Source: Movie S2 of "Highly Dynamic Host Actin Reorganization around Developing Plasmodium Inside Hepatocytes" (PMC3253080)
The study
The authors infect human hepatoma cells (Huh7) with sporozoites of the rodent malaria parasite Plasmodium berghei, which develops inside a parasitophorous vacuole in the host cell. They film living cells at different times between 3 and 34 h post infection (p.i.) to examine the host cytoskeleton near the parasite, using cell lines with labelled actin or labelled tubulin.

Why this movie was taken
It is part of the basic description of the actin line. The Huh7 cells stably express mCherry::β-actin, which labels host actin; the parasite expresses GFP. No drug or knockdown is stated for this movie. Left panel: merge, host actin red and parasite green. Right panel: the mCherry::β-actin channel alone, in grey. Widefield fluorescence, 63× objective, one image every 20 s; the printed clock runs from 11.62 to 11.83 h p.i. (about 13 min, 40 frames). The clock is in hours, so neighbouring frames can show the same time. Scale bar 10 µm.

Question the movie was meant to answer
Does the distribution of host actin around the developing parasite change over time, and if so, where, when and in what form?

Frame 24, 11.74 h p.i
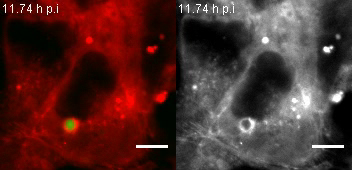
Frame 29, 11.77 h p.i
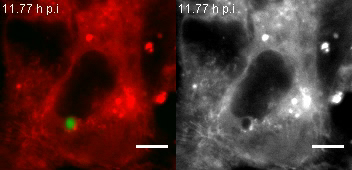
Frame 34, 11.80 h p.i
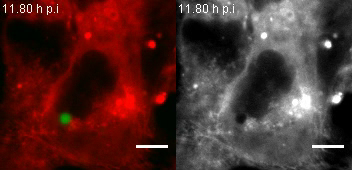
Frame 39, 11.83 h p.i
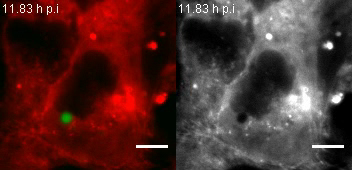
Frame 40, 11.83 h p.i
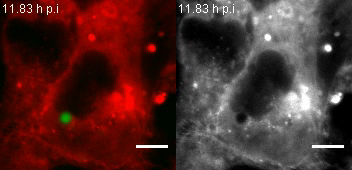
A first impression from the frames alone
The vacuole jumps away from the last actin arc only after the shell has broken down. Frames: the parasite stays in place through assembly and peak, then between frames 29 and 32 it shifts along the nuclear end, away from the side holding the arc, and stays at the new site to the end. The notes measured about 1.5 µm in one 20 s step and about 2 µm in total, with the nucleus almost still. Inference: the closed shell may act as a symmetric cage, and breaking its symmetry would give a net push, like symmetry breaking of actin shells on beads that starts comet motility in other work. Alternatives are tether release, flow or microtubule transport.

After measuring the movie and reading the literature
Opening actin shell may squeeze parasite aside
In one malaria parasite inside a liver cell, both times a closed shell of host actin opened on one side, the parasite became oval and shifted away from the actin that remained; whether the actin pushed it is untested.

A Plasmodium berghei parasite lies in its vacuole against the lower end of the host nucleus. Host actin closes around it as a shell, the shell opens towards the nucleus, and the vacuole leaves its place. Cause cannot be tested in these movies: there is no perturbation, no 3D view and only one parasite with a closed shell.

The movement itself is real. After background correction it covers 1.47 µm in one step and 2.29 µm over frames 28-32; no other step exceeds 0.41 µm, and the nucleus is almost still. The hole in the actin channel moves too. The first reading needs one correction: the vacuole creeps 0.62 µm while the arc is still visible, then jumps. The jump points within about 10 degrees of directly away from the arc, but the creep is 67-81 degrees off.

The first reading missed a shape change. As the shell opens, the parasite becomes oval (1.12-1.19, frames 25-30) and is nearly round at the first frame after the jump. Pinching by the flanks of an opening shell would look like this.

Movie S6 appears to show the same cell and parasite about half an hour later (match 0.82 against 0.28 for another movie). Its single close-then-open event, found with a local rim criterion, is followed by an aspect ratio of 1.52 and a 1.3-1.4 µm shift away from the arc. The shell that forms later does not reopen by that criterion, and no such shift occurs. So 2 of 2 close-then-open events fit, both in one parasite.

Several measurements speak against a strong claim. Shifts of 1.35 and 1.30 µm over four steps occur in S4 and S5 without a closed shell, so only the S2 jump is exceptional in size. In S6 the parasite is oval for long periods without shifting much. Steps show no general tendency to point away from actin. In S2 the elongation and jump axes differ by about 40 degrees, and the nucleus biases the arc direction.

The source paper reports clouds, deformation in S6 and translocation with tails, but not this jump or its reversible deformation, in the text and figures I opened. Actin shells that open around beads and flash on phagosomes are known. I judge this a new case of a known kind. That actin squeezes or pushes the vacuole is the best reading, at about 55%; release of a restraint is the main rival. Tracking many vacuoles in 3D, with actin, myosin and microtubule inhibitors, would decide.

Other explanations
1. Release of a restraint: the shell or a tether held a loaded vacuole, which moved when the shell dissolved. For: net motion within the shell only 0.27 µm (frames 20-28); the jump comes at the end of the flash. Against: the parasite deforms before the jump. Cannot be separated without perturbation. About 22%.
2. Microtubule-motor transport or unrelated saltation. For: one step of about 70 nm/s is within motor speed (established knowledge), and S4 and S5 show 1.30-1.35 µm shifts over 4 steps without a closed shell. Against: timing and the re-rounding in S2. About 14%.
3. Nuclear pressure, flow or z-rolling. For: small GFP dimming; the vacuole ends at the nuclear corner. Against: nucleus and surroundings almost still. About 8%.
4. Stage jitter, splice or tracking artefact: <1%; background registered, actin hole moves too.
5. Sustained comet-tail propulsion: the arc does not become a tail and motion ends within about a minute. About 1%.

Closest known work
PMC3253080 (source, opened): nearest paper. Same movies; deformation by actin (S6) and translocation with tails reported. Left as new: the jump after a symmetrical shell opens, with reversible deformation, and the order of gap, oval shape, shift.
PMC2738636 (opened, passages): nearest mechanism. Actin shells on beads break symmetry; elastic recoil and pulsatile motion; describes the older 'soap-squeezing' model and argues against squeezing for smooth motility. Differs: purified system and beads; here a deformable parasite in its vacuole and a single jump.
PMC2920849 (opened, passages): repeated actin flashes/cages on Cryptococcus phagosomes, citing Yam & Theriot 2004 (not opened). Same: transient cages. Differs: the passages read describe no jump on cage opening.
PMC3469565 (abstract only): Chlamydia inclusion actin coats, correlated with extrusion, no flashing.

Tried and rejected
Drift and nuclear motion and splice or green-only artefact: rejected. General rule that steps point away from actin: not supported at lag 0 in S2, S4, S5 or S6; S4 correlations are positive at lags +1 to +3, as if actin appears behind the vacuole after it moves. S6 directions in a check were unusable (baseline) and were redone in a check. First closed-shell detector discarded: its whole-field reference called 329 of 335 S6 frames closed and 70 S5 frames closed; replaced by a local reference and checked by eye, where S5 shows patches or arcs, not a closed shell. Hole diameters in a check fail where the hole merges with the nucleus. S4 is no roundness control (median 1.15); S1 (1.07) and S5 (1.05) are.

